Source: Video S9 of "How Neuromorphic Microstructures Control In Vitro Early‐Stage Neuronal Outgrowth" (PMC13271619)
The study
The authors print arrays of microstructures shaped like dendritic spines (thin, stubby or mushroom-shaped) at three densities by two-photon polymerization, culture primary neurons on them, and test how shape and density affect early outgrowth.

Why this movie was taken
It is one of nine live recordings, one per shape and density. Primary cortical neurons from 9-day chicken embryos were plated on poly-L-lysine-coated mushroom-shaped microstructures at low density (0.045 per µm²). Single-panel transmitted-light imaging (brightfield; the figure legend says phase contrast), no fluorescent marker, 37°C, over the first 24 h of culture. There are 73 frames, so about 20 min apart if they span the full 24 h; no clock or scale bar is printed. The paper does not say what the small dark dots are.

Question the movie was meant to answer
How do neurites and their growth cones behave over the first day on this substrate?

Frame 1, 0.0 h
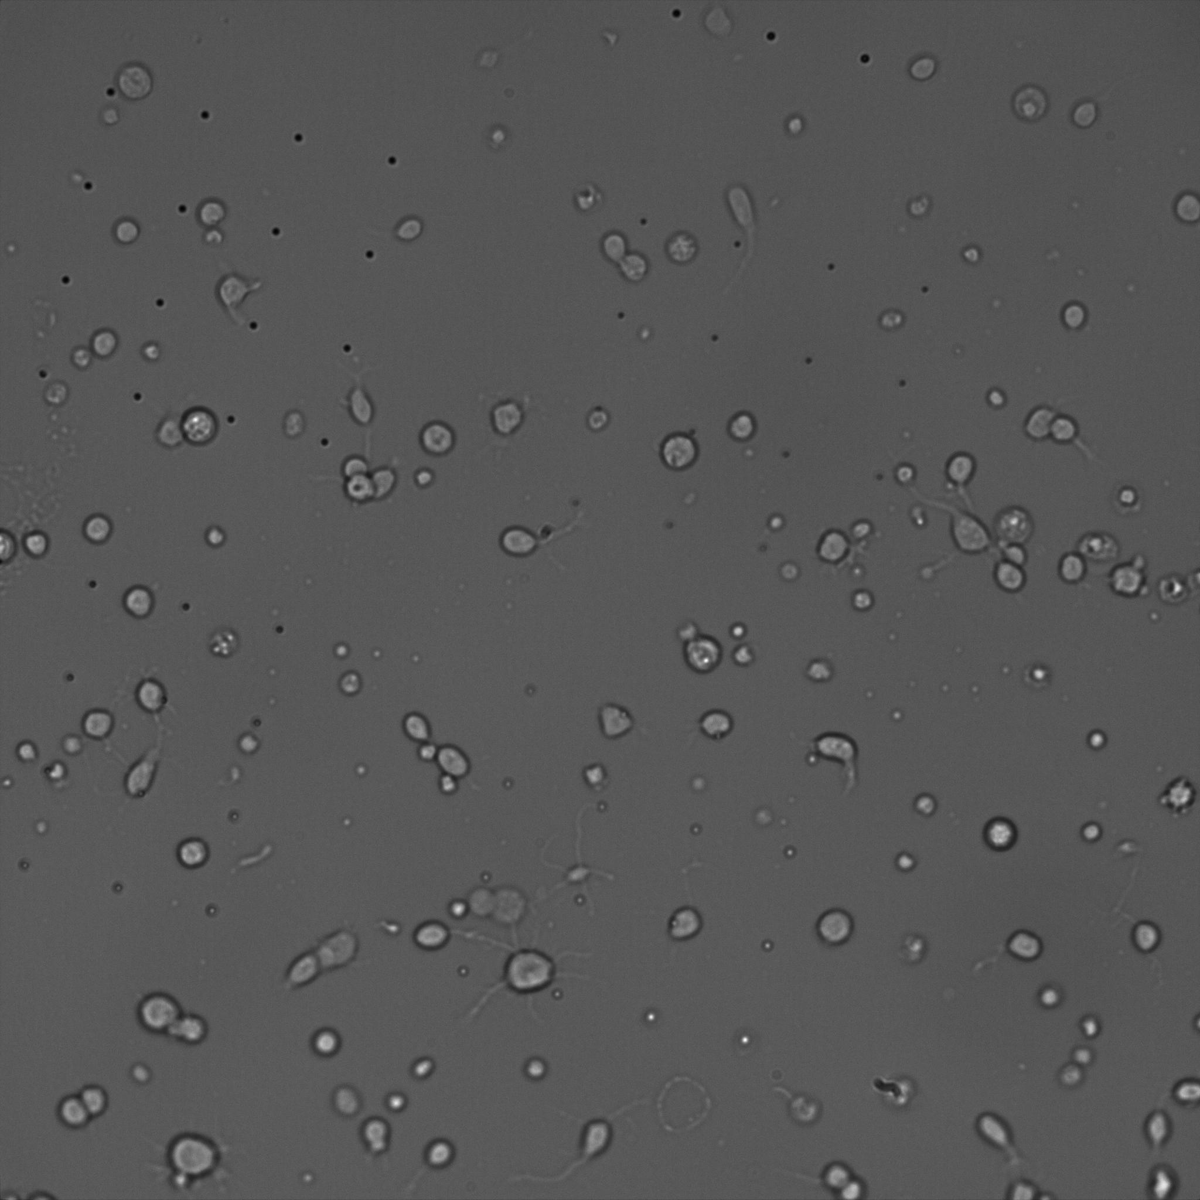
These are primary neurons from embryonic chick forebrain, stripped of their original processes by dissociation and now rebuilding them on poly-L-lysine. The polycation holds the negatively charged cell surface. Work on other neurons shows that growth cones then pull outward by coupling actin flow to adhesions, while microtubules follow and consolidate the neurite. The experiment asks how spine-like mushroom topography affects this: a growth cone might follow, grip, bypass or stall at a structure.

The culture is at an early, unsynchronised stage. Most somata are still round and lack visible processes, as expected of recently settled neurons. A minority have begun outgrowth: several tapered cells extend one or two thin neurites from their poles, and a large soma in the lower part of the field radiates several, which resembles the multipolar stage before an axon is chosen. Most neurons sit apart, with a few pairs and small clusters, so there is no network yet. Granular or shrunken bodies and small spheres are probably dying cells and dissociation debris.

The regular square lattice of dark dots suggests printed features, but their spacing of several soma widths looks too sparse for the stated density, so I would not assume each is a mushroom.

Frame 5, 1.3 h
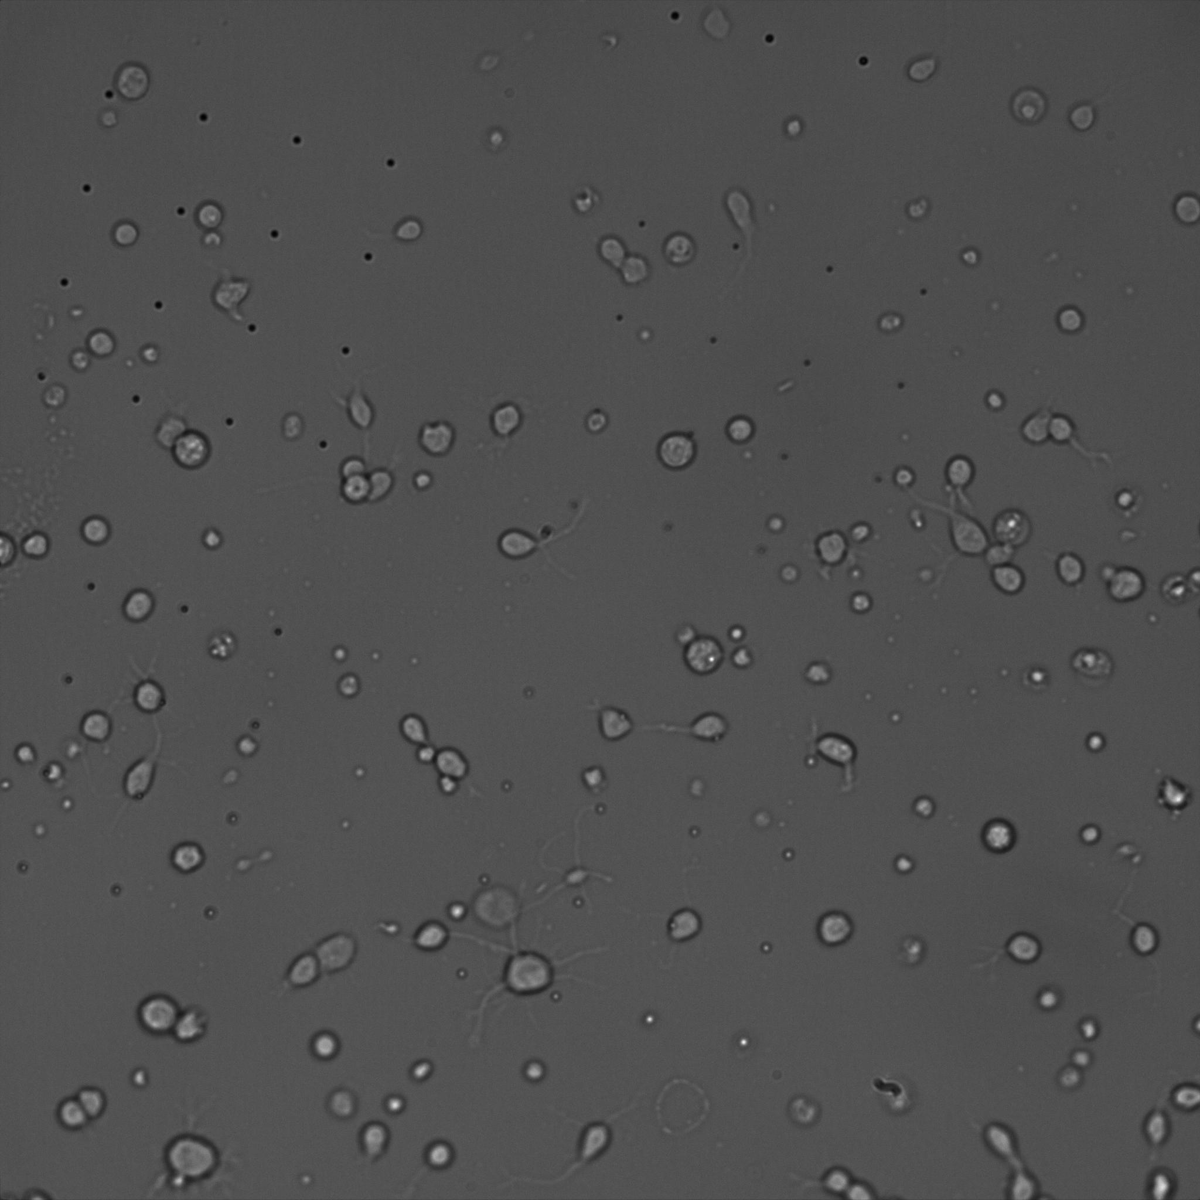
The neurons are moving further from rounded attachment into neurite initiation, each on its own schedule. One nearly round cell near the middle changes most: it becomes tapered within about the last 20 minutes and sends a thin neurite almost to its triangular neighbour, which sprouts a fine process of its own. Such speed suggests an actin-led protrusion probing before microtubules consolidate it; contact is not resolved. Elsewhere growth is steadier. The three-cell cluster lengthens one hair-thin neurite over the whole interval, while the large multipolar soma keeps several competing arms.

Outgrowth is not one-way: the angular cell at upper left loses a side process. Two pale spheres beside the multipolar soma become one, probably dying, swollen bodies fusing, and a vacuolated cell shifts several diameters, so it was poorly attached.

No growth cone clearly turns at a lattice dot. One tip, the leading process of the teardrop-shaped neuron near the middle, barely advances beside a dot, which could be a stall or coincidence, so topographic guidance remains unproven.

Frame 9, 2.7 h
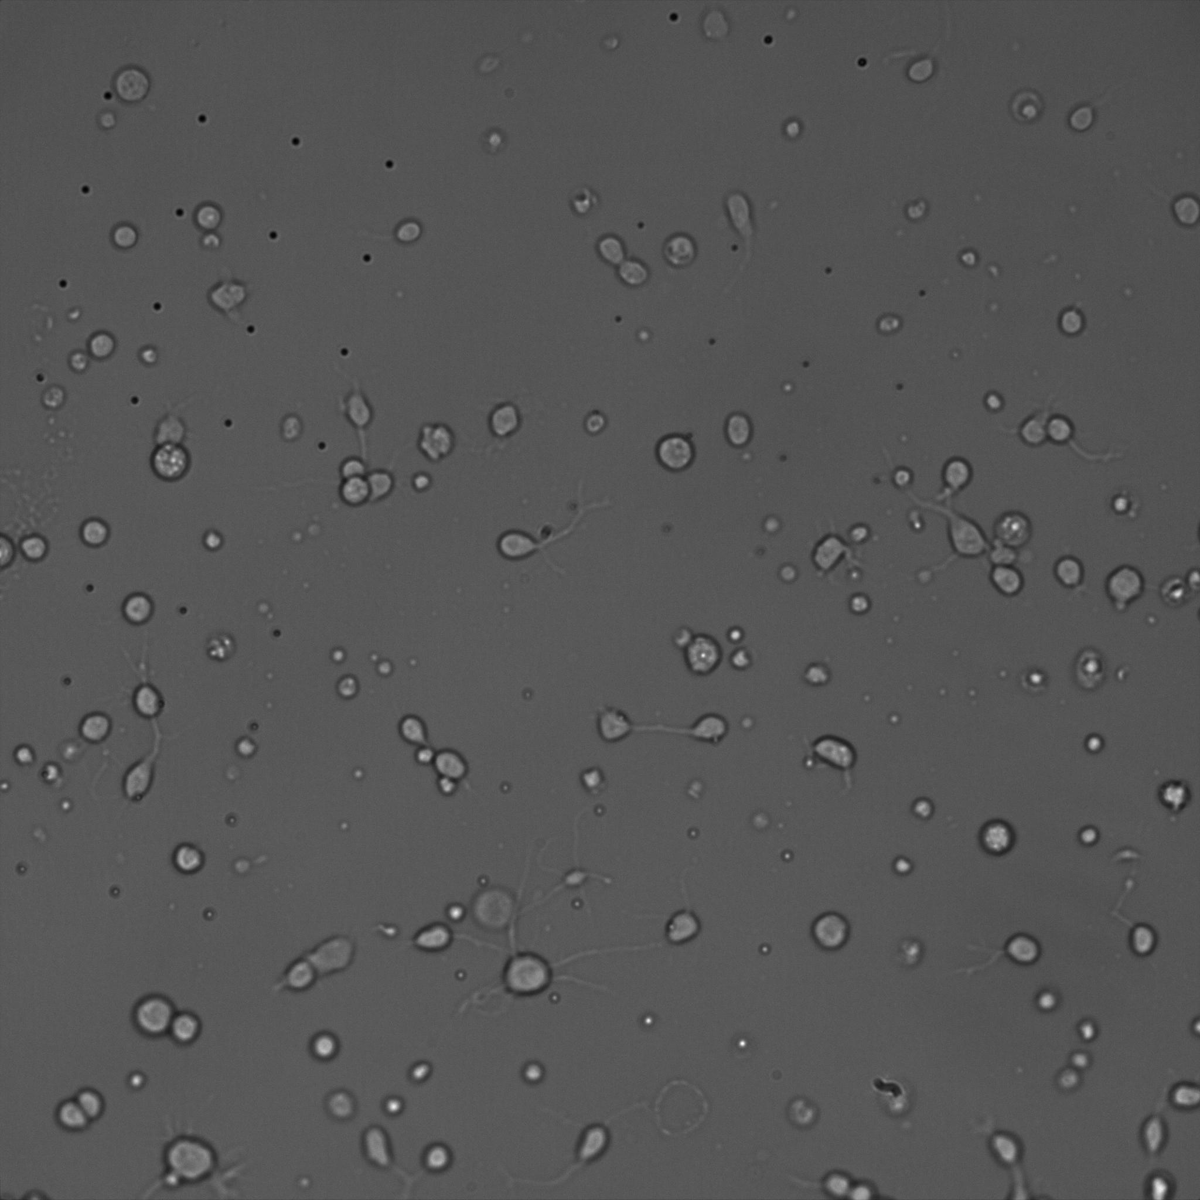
The neurons are now reaching one another, so isolated sprouting is giving way to a few apparent cell-to-cell bridges. The middle pair's neurite spans the gap and runs straight between the somata, filling the gap left in the previous note. The large multipolar neuron lengthens one arm until it meets a neighbour that has become tapered. Straightness suggests tension, but the paired somata hardly move, so adhesion probably balances the pull. Membrane continuity is unresolved, and functional synapses would be unlikely this early.

Neurite growth remains selective: the multipolar neuron's upper arm also advances while its lower one draws in and curls, consistent with local differences in adhesion and microtubule support. The teardrop-shaped neuron's leading process, held beside a lattice dot until about 2.0 h, forks there and pushes past it, probably as its growth cone splits to explore two directions. Near the top right, a previously bare soma extends two fine processes.

A rounded cell near the three-cell cluster alternates between smooth and lobed outlines, suggesting actomyosin-driven blebbing rather than steady collapse. The pause beside the dot may be a contact response, but one coincidence cannot show guidance.

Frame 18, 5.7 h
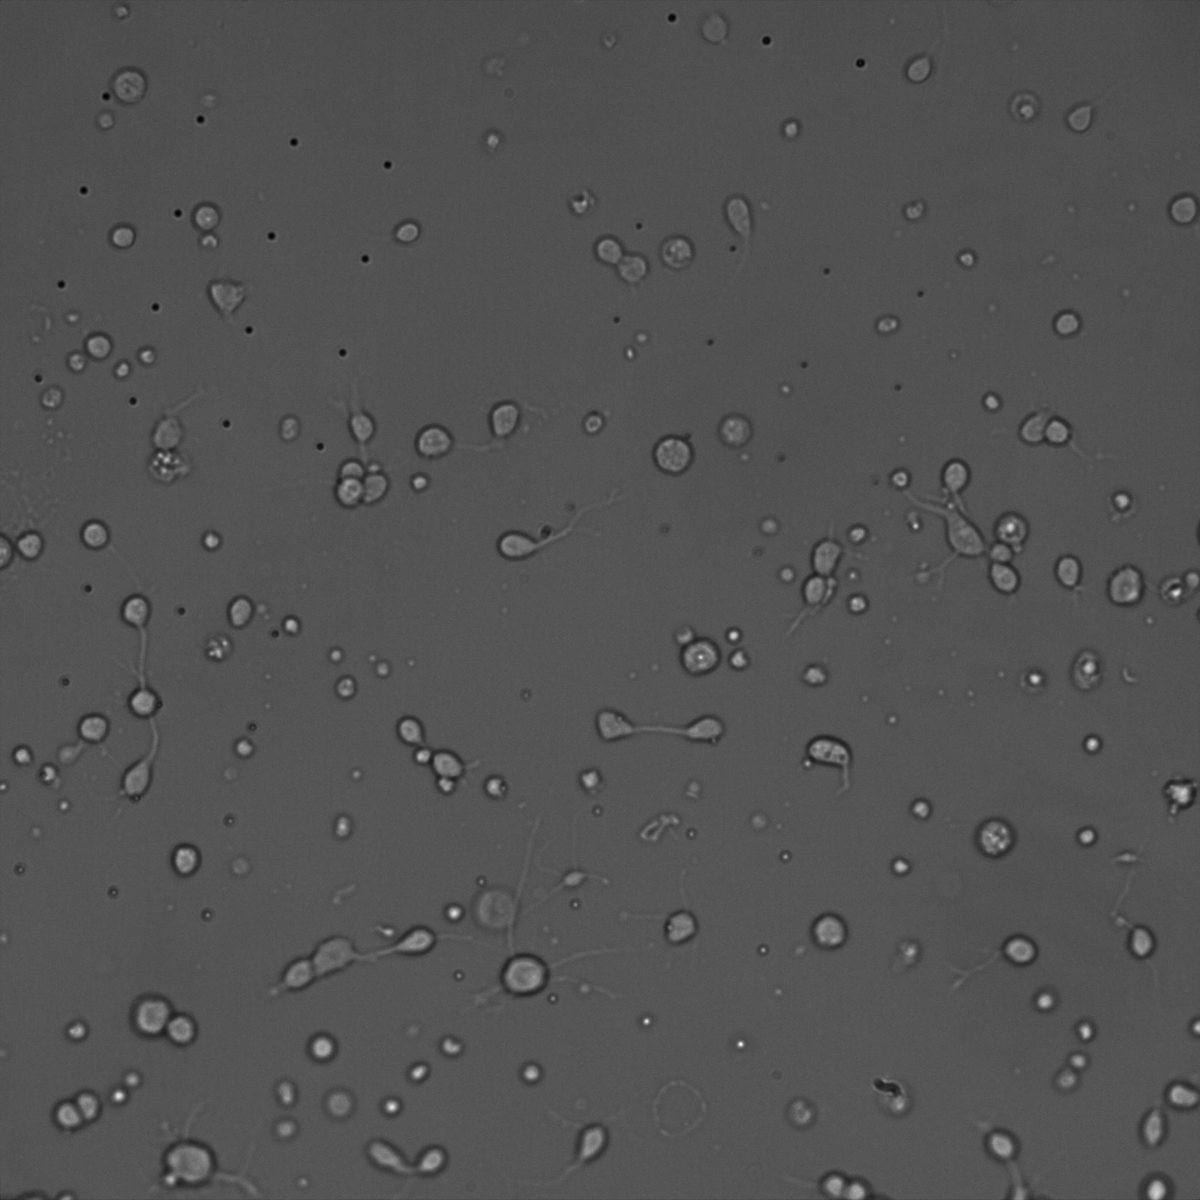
The neurons are building short chains, with connections forming while unsupported processes are withdrawn. At left, a formerly round cell joins a linked pair. Left of the multipolar neuron, a neighbour links to an adjacent pair and its soma shifts toward them. Near the bottom, two newly linked somata draw closer, so tension in some bridges probably overcomes adhesion, unlike in the still-stationary middle pair.

The multipolar neuron lengthens its upper arm as its curled lower arm shortens; its bridge to the right-hand neighbour is no longer clearly continuous. The teardrop-shaped neuron near the middle loses one fork and advances the other, consistent with branch selection.

The lobed cell smooths and extends a neurite, supporting reversible blebbing. In contrast, a vacuolated cell at left abruptly breaks into granules, probably dying. Beside the right-hand cluster, a second cell appears and soon sprouts; late settling is likely because other cells arrive, though division remains possible. No guidance by dots is evident.

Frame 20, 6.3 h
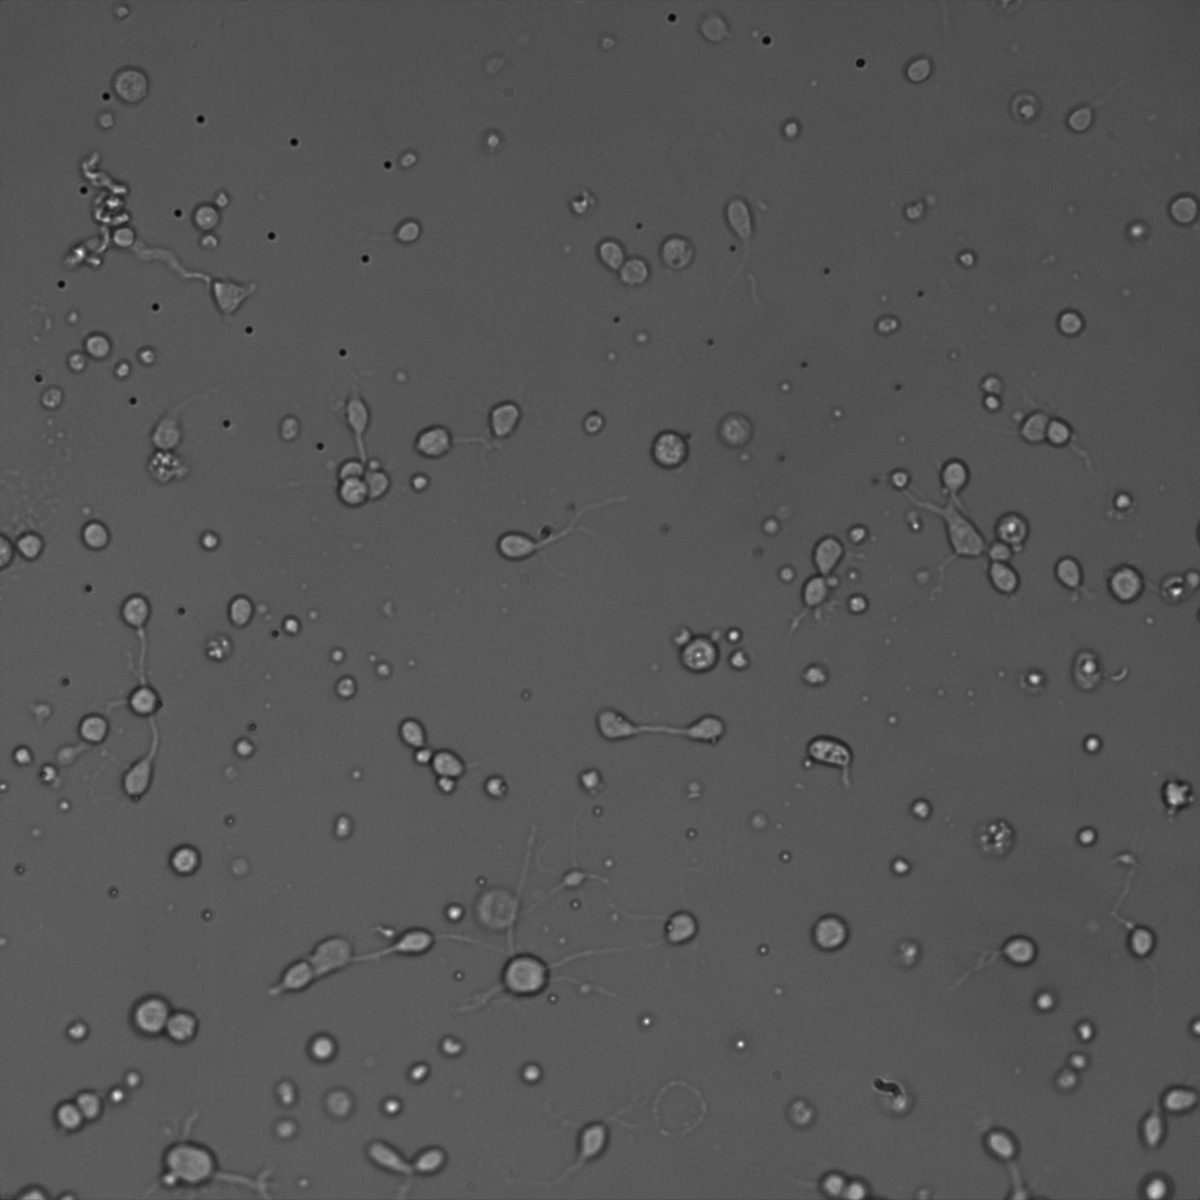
The neurons are mostly testing and revising existing connections, adding few new ones. The middle soma of the left-hand chain extends a fine side process toward its round neighbour, while the thin strand beyond the chain's upper cell fades in the last 20 minutes. The cell right of the multipolar neuron keeps its sideways process, but its upper one fades near the soma while the outer part stays visible. Such faint signals probably reflect very thin, sparsely supported processes, so I would not call either one lost. The multipolar neuron's lower-left arm spreads outward again, so its earlier shortening was not permanent. The large soma near the bottom-left edge now ends one thick process in a fork, consistent with a splitting growth cone.

The thick, wavy strand beside the triangular upper-left cell is not outgrowth: it trails from a tangled mass that entered at the field corner by 6.0 h and has moved further in by 6.3 h, probably drifting dissociation debris. A large vacuolated cell at right abruptly becomes granular within the last 20 minutes, probably another lytic death.

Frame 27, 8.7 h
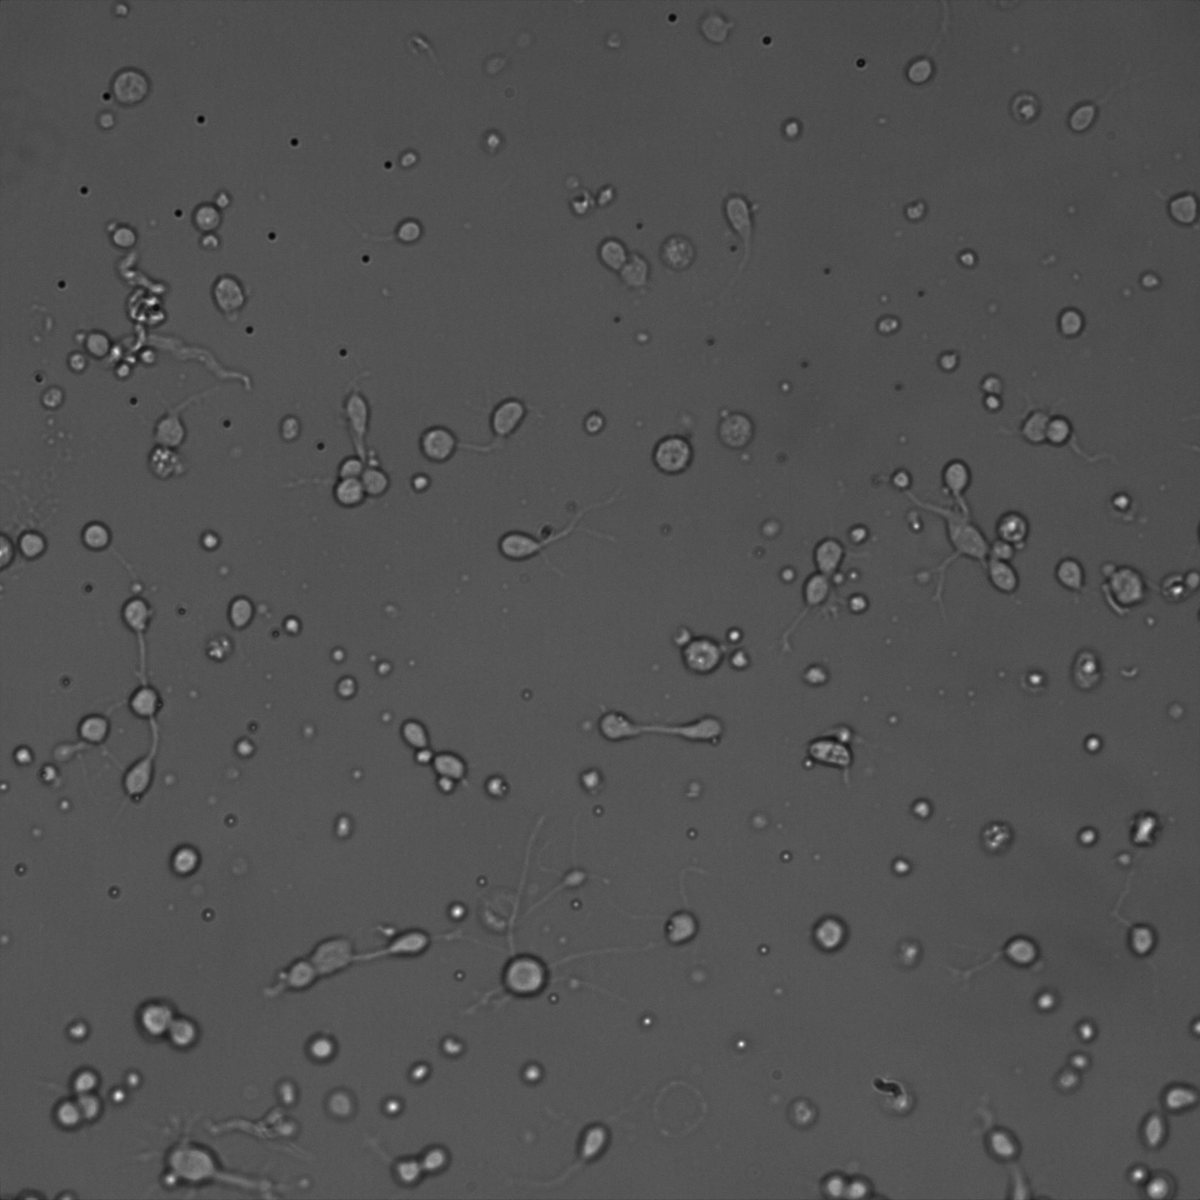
The neurons are still remodelling fine processes, but fading proves reversible. The cell right of the multipolar neuron shows its full upper process again, and the left-hand chain's top cell soon regains the fine strand that runs nearly to the round neighbour above, so neither was lasting withdrawal. The teardrop-shaped neuron again ends in a fork, and one process at lower right also splits, consistent with growth cones exploring two directions.

At lower right, a second neuron's upward neurite lengthens by 7.7 h, and a dark, granular, probably dying body then shifts more than a soma width onto it by 8.3 h. It may have been caught and pulled, or simply drifted into contact.

The elongated partner in the bottom pair rounds up against its neighbour by 7.0 h, probably because contraction overcame weak adhesion. Beside the multipolar neuron, the pale round body fades to a ghost after 7.3 h, consistent with membrane failure.

The tangled mass keeps moving: it slides off the triangular cell, which rounds up. The strand now beside the large bottom-left soma drifted there, so it is not outgrowth, although that soma does extend many short, filopodia-like spikes. No guidance by dots is evident.

